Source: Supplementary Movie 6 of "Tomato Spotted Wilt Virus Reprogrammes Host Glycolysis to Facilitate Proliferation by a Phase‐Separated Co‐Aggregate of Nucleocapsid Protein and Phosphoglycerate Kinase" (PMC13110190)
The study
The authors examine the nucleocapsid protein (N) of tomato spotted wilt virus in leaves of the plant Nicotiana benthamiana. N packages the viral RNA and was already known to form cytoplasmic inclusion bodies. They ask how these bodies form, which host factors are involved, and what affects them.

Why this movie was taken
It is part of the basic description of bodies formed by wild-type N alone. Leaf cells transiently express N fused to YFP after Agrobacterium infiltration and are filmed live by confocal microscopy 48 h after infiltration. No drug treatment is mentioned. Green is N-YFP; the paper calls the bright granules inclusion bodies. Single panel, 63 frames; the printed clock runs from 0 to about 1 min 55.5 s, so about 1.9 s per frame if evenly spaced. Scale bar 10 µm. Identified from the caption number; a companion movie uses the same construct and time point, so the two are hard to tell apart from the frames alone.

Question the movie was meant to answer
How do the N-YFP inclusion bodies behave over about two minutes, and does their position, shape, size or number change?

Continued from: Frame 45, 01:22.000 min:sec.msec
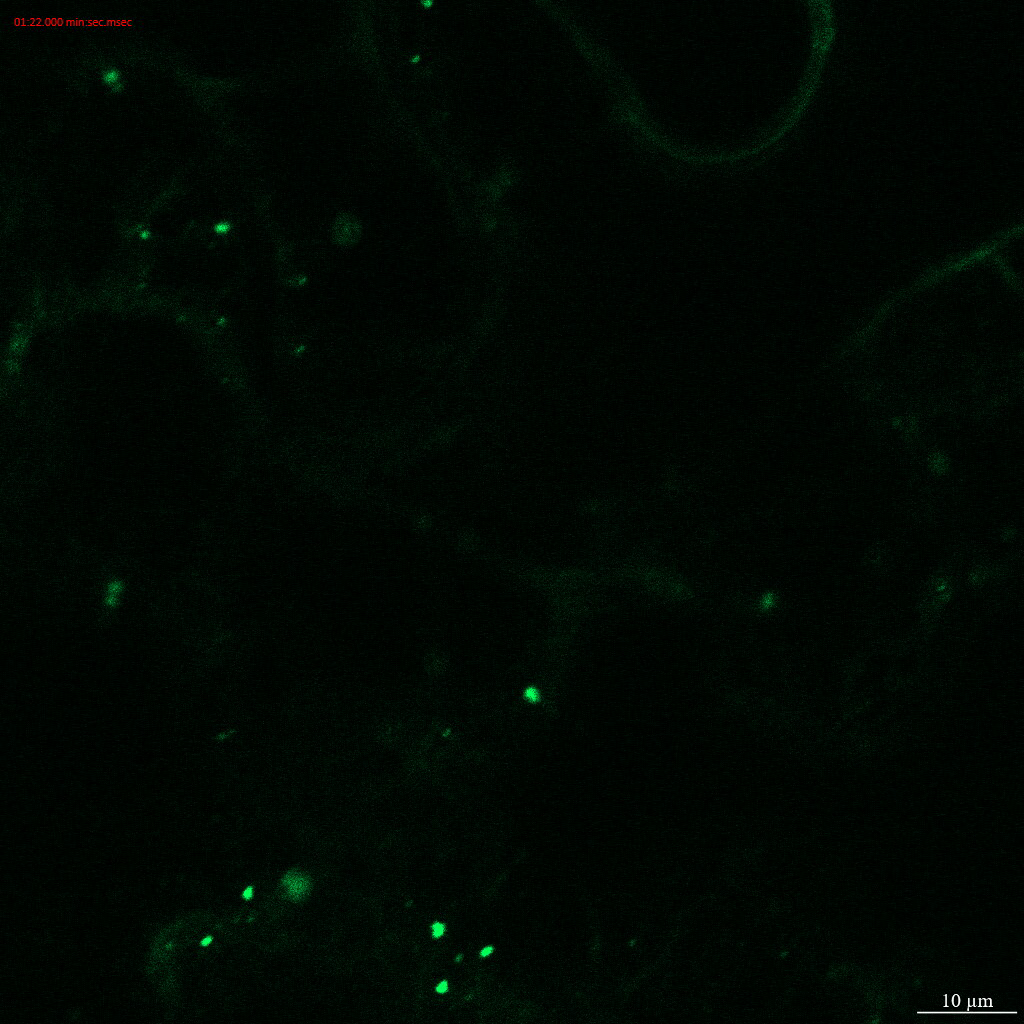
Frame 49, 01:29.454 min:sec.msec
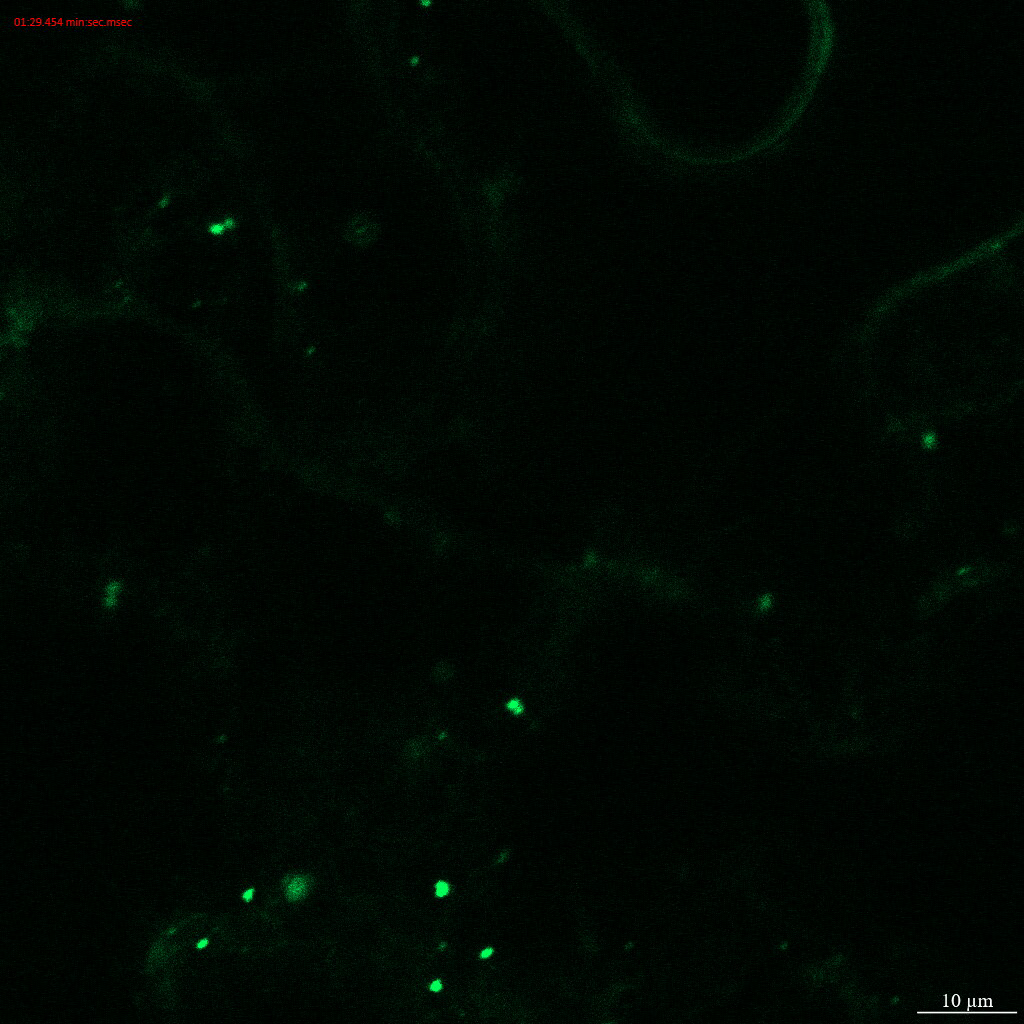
The compact body in the middle of the tissue, the best fusion candidate so far, weakens as a case of coalescence. As streaming carries it about 2 µm, a notch opens and a smaller lobe shows on one side, so two adhering bodies had probably overlapped along the line of view; a single irregular body turning remains possible.

The former dumbbell halves continue to separate, to nearly 8 µm. The smaller stays almost still while the larger waits about two seconds, then accelerates past 1 µm/s, so the two are clearly moved independently.

A dimmer spot appears beside a bright upper-left granule in the last four seconds, making a new doublet by arrival or rotation. On the right, a broad, dim body sharpens into a compact one as it shifts about 2 µm, which fits entry into focus better than condensation. The rimmed round body drifts about 1.4 µm with its rim and inner spot still visible, so it is mobile too.

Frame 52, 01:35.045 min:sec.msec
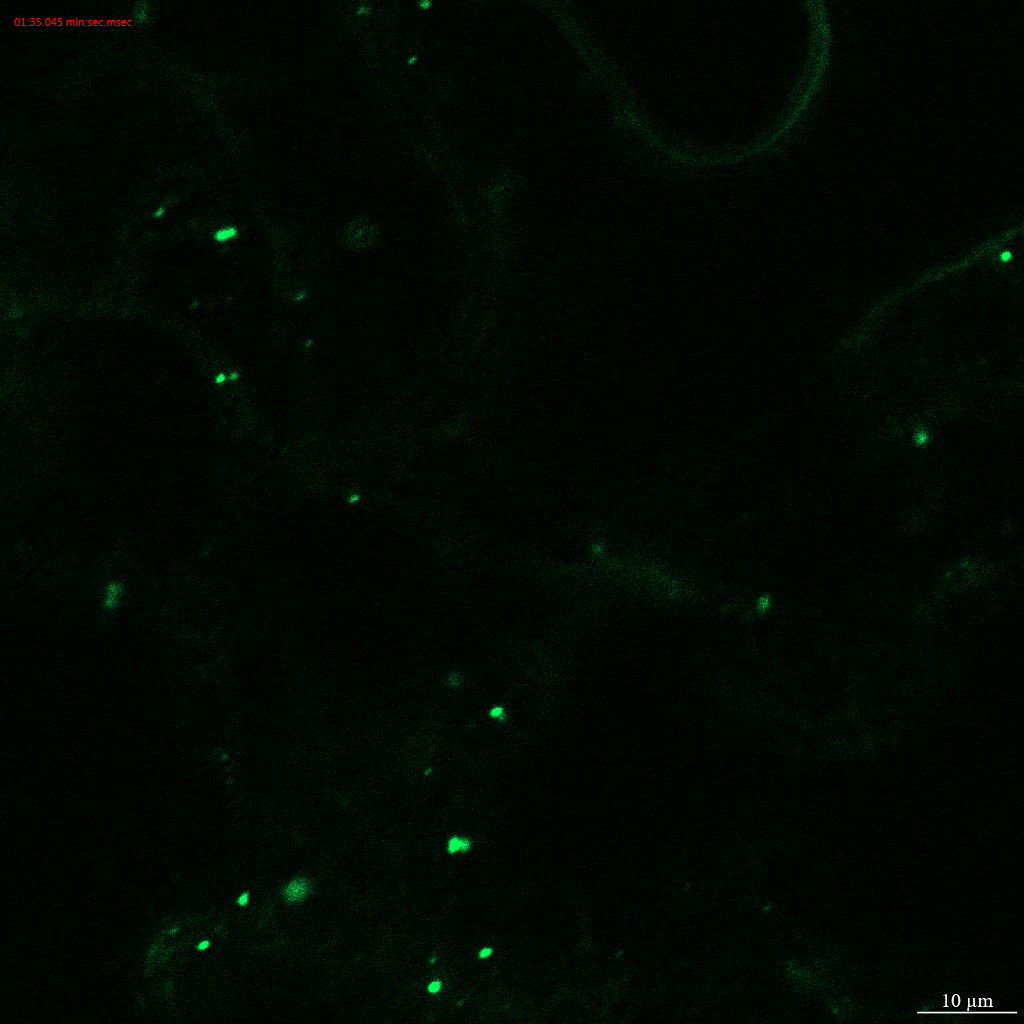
Streaming is now strongest along one cell margin, where N bodies move the same way at different speeds. If it is one granule throughout, the leader covers about 13 µm in under 4 s, roughly 3.4 µm/s and about equal to the fastest earlier run. It ends beside a smaller companion, still separated by a visible gap. A follower barely creeps, then sharpens and accelerates to about 1.5 µm/s. The shared direction suggests a common track or flow, with differing engagement or depth.

The former dumbbell halves are now about 11 µm apart: the smaller stays put while the larger accelerates past 1 µm/s. The moving half gains a dimmer lobe, either because a faint granule nearby joined it or because it turned. The middle body still carries a small side lobe as it moves, supporting adhesion.

The upper-left doublet loses its waist in the last two seconds and becomes a bright rod about 2 µm long. Saturation or partial overlap could hide a boundary, and it has not rounded up, so coalescence remains unproven.

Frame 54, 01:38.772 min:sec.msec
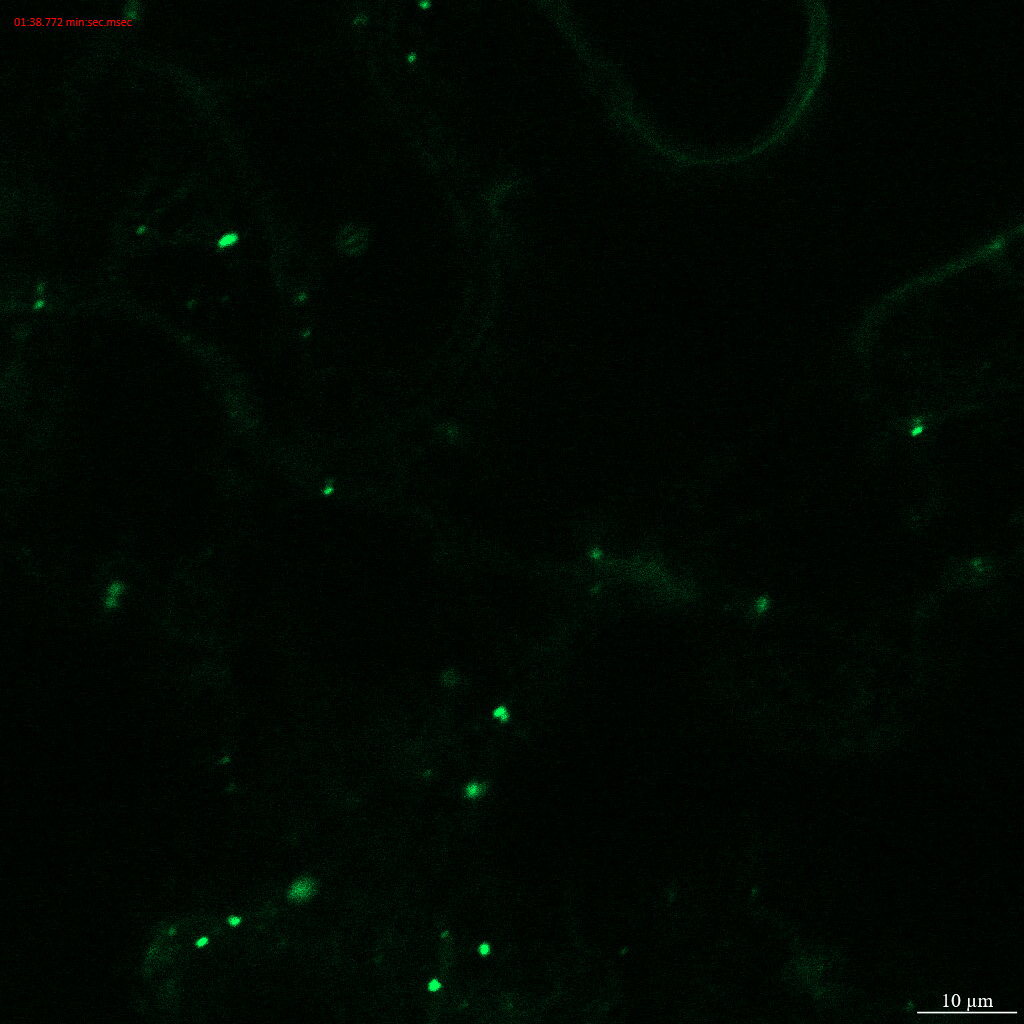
Streaming carries the leading granule along its cell margin faster than anything so far. If it is the same granule, it covers about 11 µm in the first two seconds and 9 µm in the next two, roughly 5 to 6 µm/s. It leaves its small companion behind, so their closeness was a passing encounter. The follower jumps about 2 µm, then nearly stops, so local engagement with the moving cytoplasm seems to matter as well as direction.

The mobile half of the former dumbbell moves at about 1.5–2 µm/s, ending about 16 µm from its stationary partner. Its extra lobe becomes hard to resolve as the body shrinks and dims, which fits leaving focus or turning rather than merging. The middle body keeps its notch and side lobe.

The upper-left rod stays elongated for four more seconds, giving no sign of liquid-like rounding. Two lower-left granules close from about 6 to 4 µm without touching. The rimmed round body shifts about 1 µm and shows internal streaks, still suggestive of an organelle outlined by N-YFP.

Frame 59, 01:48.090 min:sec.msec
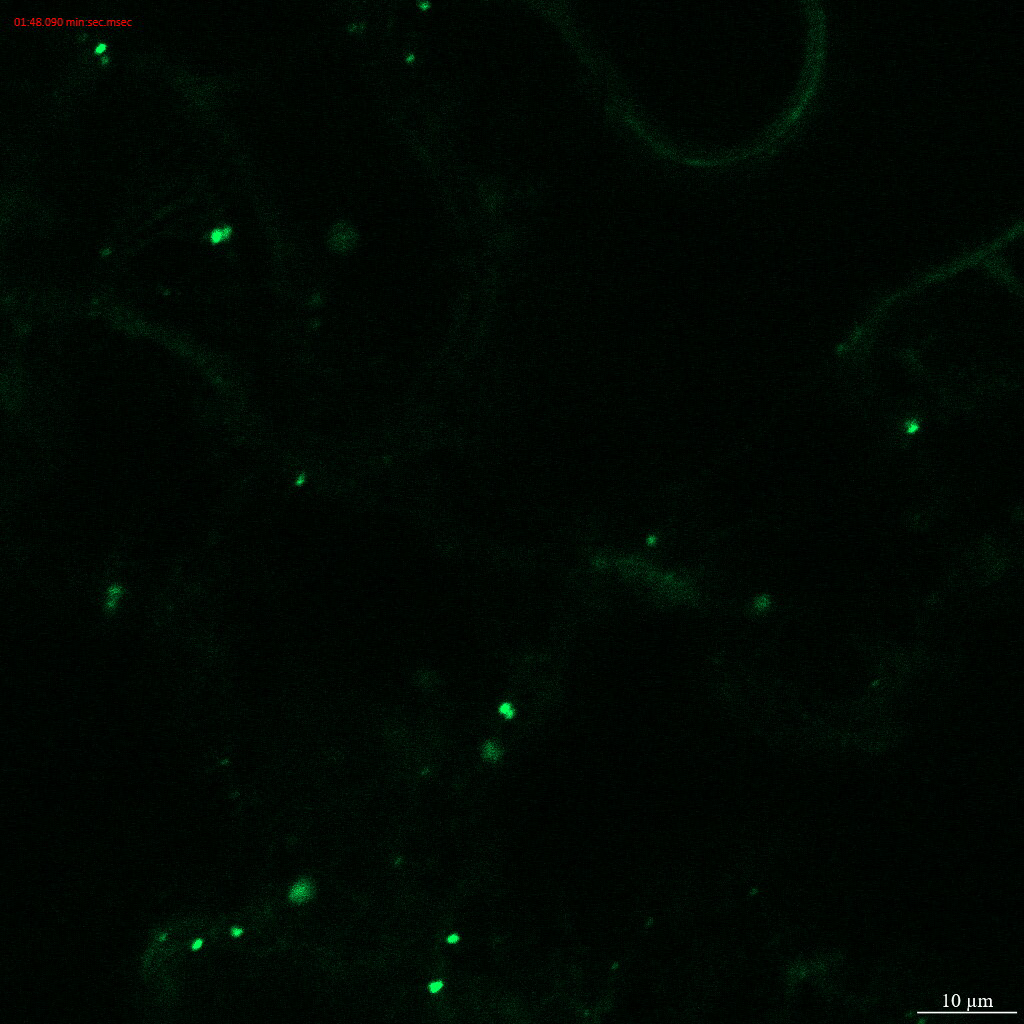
Streaming still moves N bodies without making them coalesce, and the upper-left rod is the clearest correction: after staying elongated for most of this interval, it ends as two distinct lobes, so the earlier loss of its waist probably reflected overlap or saturation. The middle body also keeps two lobes, and the left-hand doublet remains two-lobed and stationary.

A granule runs about 19 µm through cytoplasm lining a lobed cell margin, peaking near 5 µm/s, slowing to roughly 0.6 µm/s, then speeding up again as it dims. Another body, probably the mobile half of the former dumbbell, nearly stalls for seven seconds before jumping almost 3 µm toward the middle body. It stops about 4 µm short and dimmer, so they do not meet. The other half, almost still since the split, starts moving from about 1:42 and travels about 3 µm, so its long rest was not permanent anchoring. Such bursts fit intermittent engagement with actomyosin-driven flow.

The rimmed round body now appears as an evenly dim disc. A section grazing a coated organelle could hide its rim, but defocus would look similar, so its identity stays unresolved.

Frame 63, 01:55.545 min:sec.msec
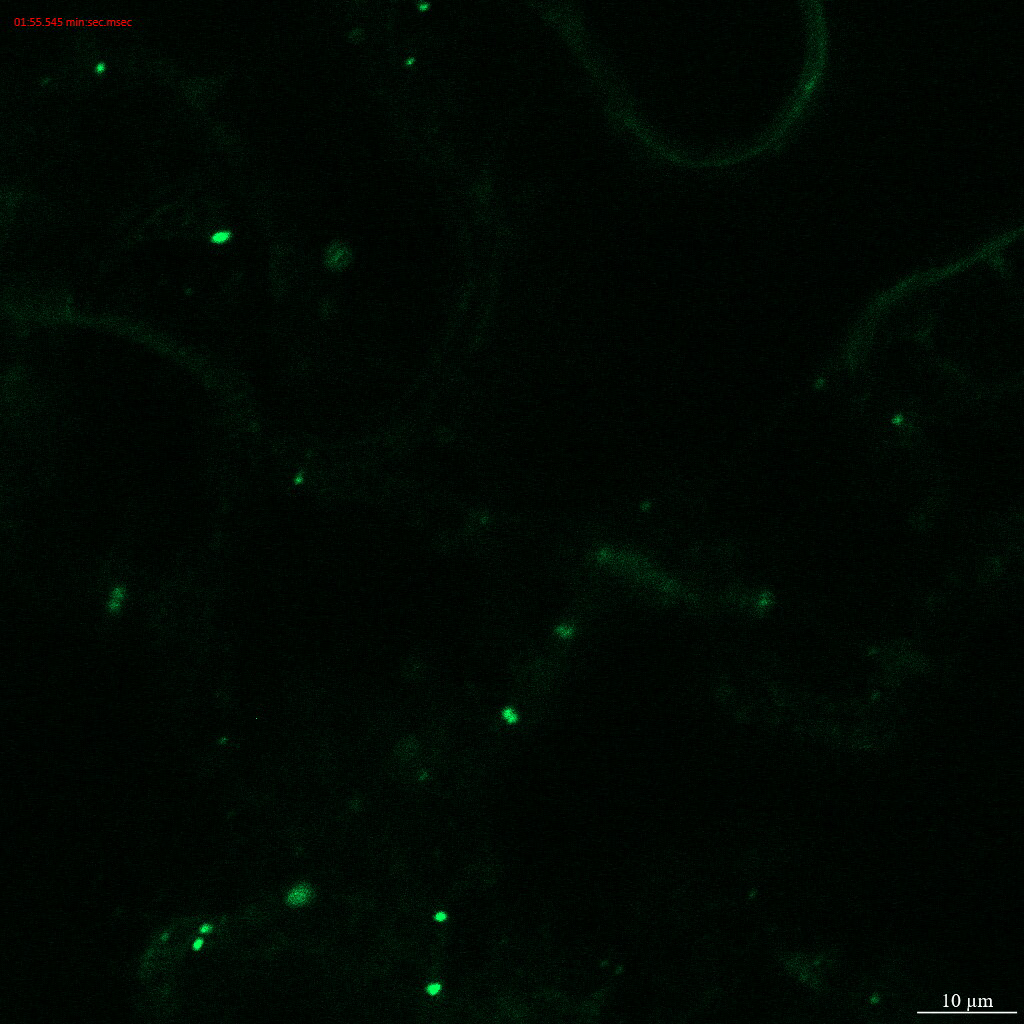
Streaming carries the mobile half of the former dumbbell up to the middle body, then probably past it without coalescence. It closes from about 4 to under 3 µm and lingers against its edge for roughly two seconds. A similar dim body then appears on the far side and sharpens about 10 µm away. If it is the same one, it jumped about 7.5 µm at nearly 4 µm/s before slowing to about 2 µm/s. The middle body stays two-lobed, so this contact left no visible trace. The other half moves on about 2.5 µm, so both products of the split now travel separately.

The two lower-left granules close steadily from about 4 to 1.7 µm but remain distinct. The upper-left pair again reads as a rod, as it did before reopening, so turning or overlap is likelier than fusion. The round body moves about 2 µm and its internal streaks return, again suggesting a structured organelle.

Over two minutes, N bodies chiefly change position and partners, and one divides into two parts that never rejoin. No lasting coalescence is demonstrated, and focus changes prevent a reliable count.

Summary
Leaf cells hold N-YFP in two pools: a weak one dispersed through the thin cytoplasm around the vacuole, and bright bodies mostly 1–2 µm across. The bodies are already present at 0 s, so their assembly is not seen. Their stop-and-go, individual movement fits actomyosin-driven streaming, although this movie identifies neither motor nor track. Typical runs are 0.5–3.5 µm/s; apparent bursts reach 5–6 µm/s around 1:35–1:43, if the same granules were followed between frames.

The main shape event is a division. The brightest body keeps a compact oval until about 25 s, lengthens and necks by 35 s, and parts between 54 and 58 s. The halves are about 5 µm apart at 1:12, 11 µm at 1:35 and 16 µm at 1:39. The larger probably passes the middle body by 1:55; the smaller starts moving at about 1:42. Streaming also makes and breaks contacts: an early pair separates by 7 s, and one member meets another granule by 32 s. Apparent fusions near 48 s and 1:22, and the rod at 1:35, later show two lobes again. Several bodies scarcely move throughout.

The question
Position clearly changes for many bodies, while others stay nearly fixed (compare 0, 35 s, 1:12, 1:35 and 1:55). Shape changes most clearly in the brightest body, from oval to dumbbell to two parts (20 s to 1:00). That sequence, with total area about conserved, is best read as fission, and it adds one body locally. Release of two adhering bodies is not excluded, because the signal is saturated and any internal boundary would be hidden. Apart from that split, no bright body shows consistent growth or shrinkage; apparent changes accompany contact, rotation or focus change. Bodies cross the single optical section, so total number cannot be judged. Lasting fusion, new assembly and dissolution are not demonstrated here. Rare or slow fusion remains possible, and the roughly 1.9 s interval makes fast tracks uncertain.

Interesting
First, one body necks and divides, yet most touching bodies neither merge nor round up within seconds. Streaming may stretch a deformable body faster than it relaxes. In the companion bleaching movie of the same construct, a bleached spot in a much larger body largely refills, so N can move within at least some bodies, which argues against a rigid aggregate. I am confident of the separation, less of its cause. Fast volumetric imaging without saturation, photoconverting one end of an oval body, and actin or myosin inhibition would test this.

Second, some bodies, such as the left-hand doublet, stay almost fixed while others travel, and one half of the split body rests for about 45 s before moving. They may be attached to ER, cortex or actin, or lie outside the flow. In the same plant species, inclusions of a foreign reovirus protein with no detectable myosin binding also move at about 1 µm/s on average, many nearly immotile, so passive transport in local flow is enough to explain much of this (PMC4591342). Actin and ER markers would separate anchoring from lack of flow.

Third, dim round bodies about 3 µm across sometimes show a faint rim or streaks (1:29–1:39, 1:55). They could be small plastids or other organelles, labelled by N-YFP or autofluorescent. Confidence is low. Spectral imaging, uninfiltrated and free-YFP controls, and plastid markers would test this.

